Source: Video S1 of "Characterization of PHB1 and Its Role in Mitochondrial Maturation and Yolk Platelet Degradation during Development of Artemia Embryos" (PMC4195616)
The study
The authors cloned PHB1 from Artemia parthenogenetica, followed its expression and location as development resumes after diapause, and used RNA interference to test what it does in mitochondria and yolk platelets. Double-stranded RNA (dsRNA) was microinjected into females with oocytes in the oviducts, and the injected animals were kept under conditions that yield live-born nauplii (larvae).

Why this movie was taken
It is the negative control of the knockdown experiment. It shows nauplii produced by adults injected with GFP dsRNA; a companion movie shows nauplii from adults injected with PHB1 dsRNA. Single panel: whole animals appear dark on a yellow-brown bright field inside a round field of view. No fluorescent marker is described for it. Frame interval, duration, magnification, scale and age of the nauplii are not stated. The file has 895 frames.

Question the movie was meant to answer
How do nauplii from control-injected mothers behave and move, as a reference for comparison with the knockdown group?

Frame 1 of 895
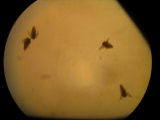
These are Artemia nauplii, larvae that swim with their heads. Each has a broad front end and a tapering, still limbless trunk, and the long second antennae are the main oars: muscles sweep them backward in a power stroke, then fold them forward for recovery. At this small scale viscosity damps coasting, so progress needs repeated beats. In newly released nauplii, that work is known to be fuelled largely by maternal yolk, stored as platelets and oxidised by mitochondria. PHB1 is a scaffold protein of the inner mitochondrial membrane, and the study asks whether it also acts at yolk platelets. These larvae's mothers received GFP dsRNA, which has no expected target in Artemia, so the larvae control for injection and for dsRNA itself.

Four nauplii are in view, all with formed bodies and extended antennae, so development has reached the swimming stage. Their limbs are held differently: one of the close pair has its antennae swept back along the trunk, while the animal in the close-up holds them out and forward beside the head. That suggests different phases of the stroke, but a single frame cannot show beating. The dense bodies fit remaining yolk, although transmitted light would darken any thick tissue.

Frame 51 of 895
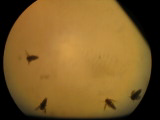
The nauplii are now clearly swimming: each travels many body lengths, broad head end leading, and keeps changing heading. The close pair separates; one member slips across the left edge, and a larva swims back in at the same place almost at once, very probably the same animal. The nauplius that started low on the right turns through a full tight clockwise loop and starts another. Its neighbour follows a wider arc along the upper right and out over the edge, and a larva soon re-enters near there. Such curves probably arise when the left and right second antennae push unequally. A wall or surface, or a response to light, could also bend the paths.

Antennae appear spread out ahead in some animals and swept back along the trunk in others, which supports the earlier reading of stroke phases. Sustained swimming requires working limb muscle, coordinated nervous control and a continuing ATP supply. Maternal GFP dsRNA has therefore not abolished these functions here, although motion alone does not measure mitochondrial respiration or yolk use. Four nauplii are in view again, probably the original four, but those that crossed the edge cannot be matched with certainty.

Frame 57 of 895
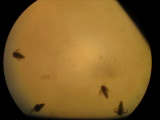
The antennal stroke itself can now be followed. In the more inward of the two nauplii near the lower right edge, the second antennae start swept back along the trunk, swing out sideways, reach forward past the head and then sweep back again. The larva advances little during the forward reach but clearly jumps ahead on the backward sweep. This supports the earlier point that drag limits coasting: thrust comes mainly from the power stroke, while recovery largely resets the oars, in other work with the limbs and setae folded to cut drag.

Its neighbour turns noticeably during one sweep. Unequal antennal push is still only probable, since both limbs appear extended. The lower-left nauplius looks briefly shortened, probably because it pitches toward or away from the viewer, so some turns are three-dimensional.

These control larvae therefore show repeated, bilateral limb movement. The unknown frame interval gives no beat rate, and a faster beat could be undersampled.

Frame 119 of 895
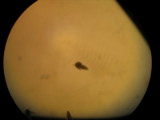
The control nauplii keep swimming and steer in all three dimensions. The central nauplius had swum in from the left edge head-right. It then foreshortened to a round body, with antennae extended through several strokes, and lengthened again with its head reversed, almost without changing position. That fits pitching through an end-on posture, strengthening the earlier view that some turns leave the image plane. Antennal strokes angled up or down, perhaps with trunk bending, could provide the torque, but the limbs are not resolved well enough to tell.

The nauplius whose stroke was described earlier instead follows a broad, one-sided arc across the field to the lower edge, as sustained left-right imbalance in thrust would produce. Its former neighbour shows a stronger version, two tight counterclockwise loops near the lower edge before it swims out. The arcing larva passes so close to the central one that an antenna and a trunk tip nearly meet, but the bodies stay apart and both swim on. The different headings argue against one shared light cue dominating, though not against weaker light responses. Fewer animals are in view because swimmers cross the edge; none visibly stops beating.

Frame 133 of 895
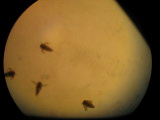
Each nauplius is beating to its own rhythm, as expected if every larva's nervous system times its own limbs. The former central nauplius spreads its antennae while the lower-left one holds its own swept back, and moments later these postures are reversed. Passive flow would not readily produce such opposed strokes.

The lower-left larva advances while its antennae go back, then nearly stalls as they reach out again, repeating in a second animal the earlier contrast between power and recovery strokes. The former central nauplius advances at each sampled step, so some of its beats may be missed. It travels nearly three body lengths along an almost straight, head-first path, consistent with balanced left-right thrust after its reversal.

A larva at the lower edge turns inward, looking shortened and then longer, again fitting a tilt in depth; it may be the one that left there. Another swims in from the left, so the earlier low count reflected edge crossing rather than loss of swimmers.

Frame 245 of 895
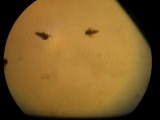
The control nauplii keep up vigorous, independent swimming, so the earlier activity was not a brief burst. Larvae repeatedly cross the field and its edges, head end leading in the paths that can be followed. Between two and about four are in view at any moment, and none stays parked in one place, although individual identities are lost between samples.

Midway, two larvae appear to overlap low in the field, trunks pointing in nearly opposite directions. Soon after, no joined pair remains, so they either passed at different depths or touched briefly and separated.

The two upper larvae now head roughly toward each other. One reaches its antennae forward beside the head while the other holds them back along the trunk, which supports separately timed strokes. Artemia nauplii are known to be attracted to light, but their scattered headings give no sign of shared attraction here. Sustained beating implies that limb muscle is still receiving ATP, probably largely from mitochondria using yolk reserves, but neither process is measured.

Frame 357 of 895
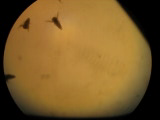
The control nauplii are still active, and two of them steer in very different ways. The larva at the left edge lingers there rounded up for a few strokes, then swims inward head first and rounds up again low in the field with both antennae held out sideways. It stays end-on through several more strokes while drifting about a body length, then lengthens facing left and swims back out near where it entered. This repeats the earlier pitching reversal, although the long end-on phase suggests it may also have swum up or down for a while. Unequal dorsal and ventral force during the strokes could turn it, but that remains a guess.

Meanwhile a second larva swims two full loops on the upper right, always counterclockwise, before straightening out to the left. A turning bias held in one direction through so many strokes strongly supports a sustained left-right imbalance in thrust, and the straight run that follows shows the larva can correct it. Now nearest the centre, this animal reaches its antennae forward at similar angles on either side of the head, which fits left and right limb muscles being activated together. The visible heads all point roughly left, but headings were scattered shortly before, so this is weak evidence for a shared light cue. There is no sign of fatigue.

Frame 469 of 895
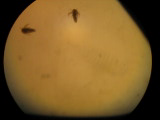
The control nauplii keep swimming independently and turning over the field. Right after all the visible heads pointed left, one larva turns round on the left, crosses the middle head-right, and at the right side curves upward and back toward the left. Later heads point up, down and left at once, so the earlier leftward alignment was probably chance, not a shared response to light.

Two close meetings follow in quick succession at the upper right. In the second, the larva that crossed the field comes nearly head to head with another, the bodies overlap, and then they part with each keeping its heading. One goes on to the left edge; the other reaches the lower right and turns up again. As with the earlier overlap, a brief contact or a pass at different depths would look alike; neither larva visibly stalls.

The upper larva now holds both antennae curved back beside the body at similar angles, complementing the matched forward reach seen earlier and again fitting left and right limb muscles working together. Between one and four larvae are in view as animals cross the edge, so the count does not measure activity. Limb muscle evidently still has enough ATP for sustained beating, though its source remains unmeasured.

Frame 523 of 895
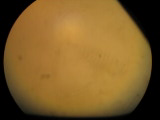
The field is empty because these control nauplii swim out of it, not because they stop. The upper larva goes out head first over the top edge, and the left one soon after over the left edge. No larva is left behind drifting or resting, as a failure of limb muscle or ATP supply might produce.

After a first empty spell a nauplius enters head first from the upper left, perhaps one that had just left, turns through roughly a quarter circle or a little more, and swims out again on the left, emptying the field a second time. During the turn it holds one second antenna almost straight out from the head while the other is already angled back along the trunk. As the outstretched limb then sweeps back, the heading swings away from that side, as expected if that outer limb pushes harder or later. This is the most direct support so far for steering by unequal left-right strokes, although a rolled body could also make matched limbs look uneven. The muscle pairs may therefore work together on straight runs yet be adjusted separately in turns.

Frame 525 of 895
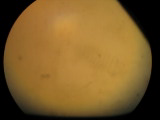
No nauplius is in view and none enters over this very short interval, so the system shows no visible change. The faint specks that remain keep their places and are much smaller than a larva, with no antennae or stroke, so they are not resting or dying nauplii.

The empty field fits the earlier reading that these control larvae swam out of view. It cannot show what they do beyond the edge, where they could be swimming, turning or pausing. It therefore adds nothing about muscle activity, ATP supply or yolk use. A larva coming back in would be the next useful evidence that swimming continues.

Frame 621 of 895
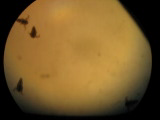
The control nauplii swim back into view, the evidence the empty field could not give: the limb muscles of at least some larvae kept working, or could restart, beyond the edge. The first returns head first over the top edge, turns and leaves again. As it goes, another comes in at the top with its antennae spread, travels several body lengths inward and then arcs round to the upper left edge. Others enter at the left and upper right, so re-entry from several sides fits independent wandering better than one shared attraction.

The larva entering at the left rounds up end-on and stays so through several strokes with both antennae out sideways, drifting little, then lengthens head-down and swims on; it is now the lower-left animal. This again fits pitching in depth, or swimming up or down, with left and right limbs extended together, and the drift ends without any sign of weakness.

Four larvae are now visible, with heads pointing right, down, down and left. Their differing limb postures again suggest separately timed strokes. The returning activity shows no obvious exhaustion, though ATP production and yolk use remain unmeasured.

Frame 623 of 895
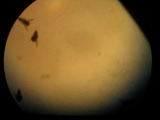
The four control nauplii are caught at different points of the stroke, and how far each one moves matches its limb phase. The lower-left larva advances most, more than half a body length head first. Its antennae were spread beside the head and now lie close to the body, as after a power stroke.

Over the same short step, the two upper larvae gain much less ground while reaching their antennae forward. The one nearer the edge brings both limbs from a sideways to a forward angle, and its neighbour extends at least one past the head. Both bodies also swing slightly, so recovery probably isn't free of turning forces.

Comparing animals side by side thus supports the earlier view that thrust comes mainly from the backward sweep and that each larva times its own beat. The lower-right larva moves a little head first, but darker illumination there hides its limbs, so its fading is not a sign of stopping.

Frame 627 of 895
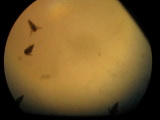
The upper nauplius nearer the edge now completes almost a full stroke. Its spread antennae sweep back beside the trunk as it jumps forward by over half a body length, then reach out again while it gains only about a fifth. This comparison within one animal is strong support for a power sweep followed by a low-thrust recovery.

Its neighbour is steering as it swims. One antenna stays forward past the head while the other is held out to the side; the forward limb then folds back, and the heading swings by roughly a third of a right angle away from it. A later or stronger push by that limb would turn the larva this way, though body roll could mimic the asymmetry. It advances at both steps, even while one limb looks forward, so part of its beat was probably missed.

The lower-left larva swims out head first. The lower-right one is clearly still moving, one antenna visible beside its trunk, which confirms that its fading was only shadow.

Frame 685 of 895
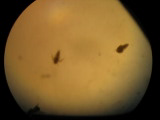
Two control nauplii meet head-on at the left and pass without obvious harm to their swimming. Their antenna-bearing ends overlap while the trunks point opposite ways, briefly looking like one double-length animal. The bodies then coincide almost completely, and each emerges on the far side, head still leading away. Solid bodies can share one outline only if one lies above the other, so this was a pass at different depths, although brushing limbs cannot be excluded. It suggests that other overlaps may also be passes in depth.

The larva that had been heading left then curves steadily clockwise, up, across and finally down, about three quarters of a circle. This strengthens the earlier case for sustained left-right thrust imbalance, since it lasts over many strokes. It ends with both antennae spread. The other larva in full view holds its limbs folded close, again out of phase.

A third larva turns end-on with both antennae extended, another reorientation in depth, then swims down along the left edge. Low at that edge it now overlaps the larva that emerged heading right from the first meeting. Limb muscle and its nervous control remain active.

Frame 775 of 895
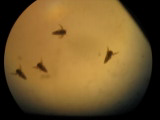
The control nauplii keep swimming and turning after close encounters, so neuromuscular control still looks intact. Two larvae on the left meet twice: they first overlap in a V, separate, turn side by side, then overlap again with one lengthwise and the other foreshortened, one antenna held out. They part afterwards, one upward and one downward, neither tangled nor stalled. Whether they touched or only crossed at different depths cannot be told.

Another nauplius comes in at the lower left, swims along the lower edge and turns upward on the right, a long counterclockwise path that fits sustained left-right thrust imbalance. Its heading then swings back the other way, so the imbalance is not fixed in one animal. The foreshortened larva of the pair stays rounded for a while near the top, which suggests continued pitching in depth.

All four larvae now have their antennae spread, and the left pair even share a heading. This weakens any single-frame argument for independent rhythms, but limb postures differed just before, so chance alignment is likelier than coordination. The spread posture may also occupy much of each stroke. The varied headings still show no common attraction.

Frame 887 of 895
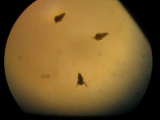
The control nauplii are still swimming and reorienting near the end of the movie, so their locomotion shows no visible decline. On the right, two larvae overlap nearly at right angles, one with its head against or across the other's front end. They are soon separate, so again touch and passage at different depths look alike; one swims off to the upper edge, the other down into the field.

This second larva rounds up end-on with its antennae out and for several strokes hardly changes place. It then lengthens and swims a closed clockwise loop about two body lengths across, heading down, left, up and, after another foreshortened moment, down again. Its net travel is small, yet the path it swims is several body lengths long, so little displacement need not mean weak muscle. The loop fits sustained left-right imbalance; the end-on phase fits pitching or swimming in depth.

That larva now spreads both antennae ahead of its head, while the uppermost one holds its limbs close to the body. These differing postures favour the earlier chance explanation for the matched spread. As a reference, these controls show persistent stroking and flexible steering; respiration and yolk use remain unmeasured.

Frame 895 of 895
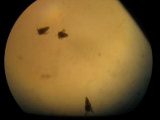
The larva that had been looping low in the field now straightens out and swims nearly two body lengths head first to the lower edge. This supports the view that its low net travel reflected steering, not weak muscle. Its antennae begin ahead of the head, swing out sideways and fold beside the trunk as it advances over a body length, then reach forward again as it gains much less. The power-and-recovery cycle therefore still works at the movie's end.

The former right-hand larva also completes a stroke, with its antennae folded, forward, sideways, then swept back. Both limbs move at similar angles until its body shortens, probably from pitching or rolling. The uppermost larva turns away from the limb held back while the other reaches forward, as expected if the limb that has already swept back pushed more, so again fitting unequal left-right thrust. These two draw close without visible contact.

As the reference group, these control larvae retain coordinated limbs and flexible steering, with no visible fatigue. Muscle ATP supply is evidently adequate, but whether yolk or mitochondrial function is normal remains untested here.

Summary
Artemia nauplii row with their long second antennae: muscles sweep the limbs back for thrust, then reach them forward for recovery. Viscous drag limits coasting, so each larva must keep beating, which demands steady ATP. In other work, yolk reserves and mitochondria largely supply this.

These control larvae swam head first from frame 1 to frame 895. Body advance was tied to the backward sweep at 51–57 and 133, and within single animals at 623–627 and 887–895. One full beat spans about three successive distinct images: in a larva followed from frame 51, each power step carried it about half a body length and the steps between much less. Backward steps during directed swimming were almost absent, whereas copepod nauplii slide back during recovery (PMC3480368). Larvae out of phase with one another (133, 623) suggest that each nervous system times its own stroke. They looped repeatedly in one direction (1–45, 57–95, 261–325, 857–887), arced (119, 685) and reversed, apparently by pitching in depth (99–119, 301–335). Between none and about four were in view. The field emptied twice (about 483–495 and 515–539) as larvae swam out, and larvae were back from 541. Close encounters left no pair stuck or stalled; at 643–649 two larvae crossed at different depths. Mean advance per image, about a third of a body length, did not fall between the first and last quarters of the movie.

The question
Nauplii from GFP dsRNA-injected mothers swim actively and independently, with repeated antennal strokes, straight runs, loops, arcs and turns in depth. Frames 57, 133, 623–627 and 887–895 show the stroke; 119, 357, 685 and 887 show steering; 541–621 shows activity after the empty intervals.

The movie answers the question clearly as a qualitative reference, but only partly as a quantitative one. Without a time or length scale, speed and beat rate exist only per image and per body length, and larvae leaving view prevent counting. In the companion knockdown movie, larvae of similar apparent size advance about a quarter as far per image and show no clear three-image beat in their advance, if both were filmed at the same rate and magnification. That comparison rests on few animals, and neither movie measures respiration or yolk use. Matched age and ideally larvae from uninjected mothers would be needed.

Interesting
Larvae may steer by unequal left and right strokes. Headings swung away from an outstretched limb about to sweep back (505–507), away from a forward limb as it folded back (623–627), and away from a limb already held back (893–895). All fit a turn away from the limb that pushes more. Confidence is moderate, because body roll can mimic asymmetry. High-speed imaging from two angles, or restraining one antenna, would test it.

Single larvae held a turning bias through whole loops, clockwise in some and counterclockwise in others, and then swam straight. The bias is therefore probably a neural or mechanical state that can be changed, not a fixed defect of one limb, although rolling over would also reverse its apparent direction. Long three-dimensional tracks would separate these, and would show that small displacement can hide active swimming, as in the loop at 857–887.

Larvae often became end-on for several strokes and sometimes reappeared with the head reversed (103–119, 301–335). Pitching may allow reversal in little space, or vertical swimming may contribute. I am confident that they tilt in depth, but less so about the mechanism. Three-dimensional tracking with controlled light direction could separate steering from light responses.

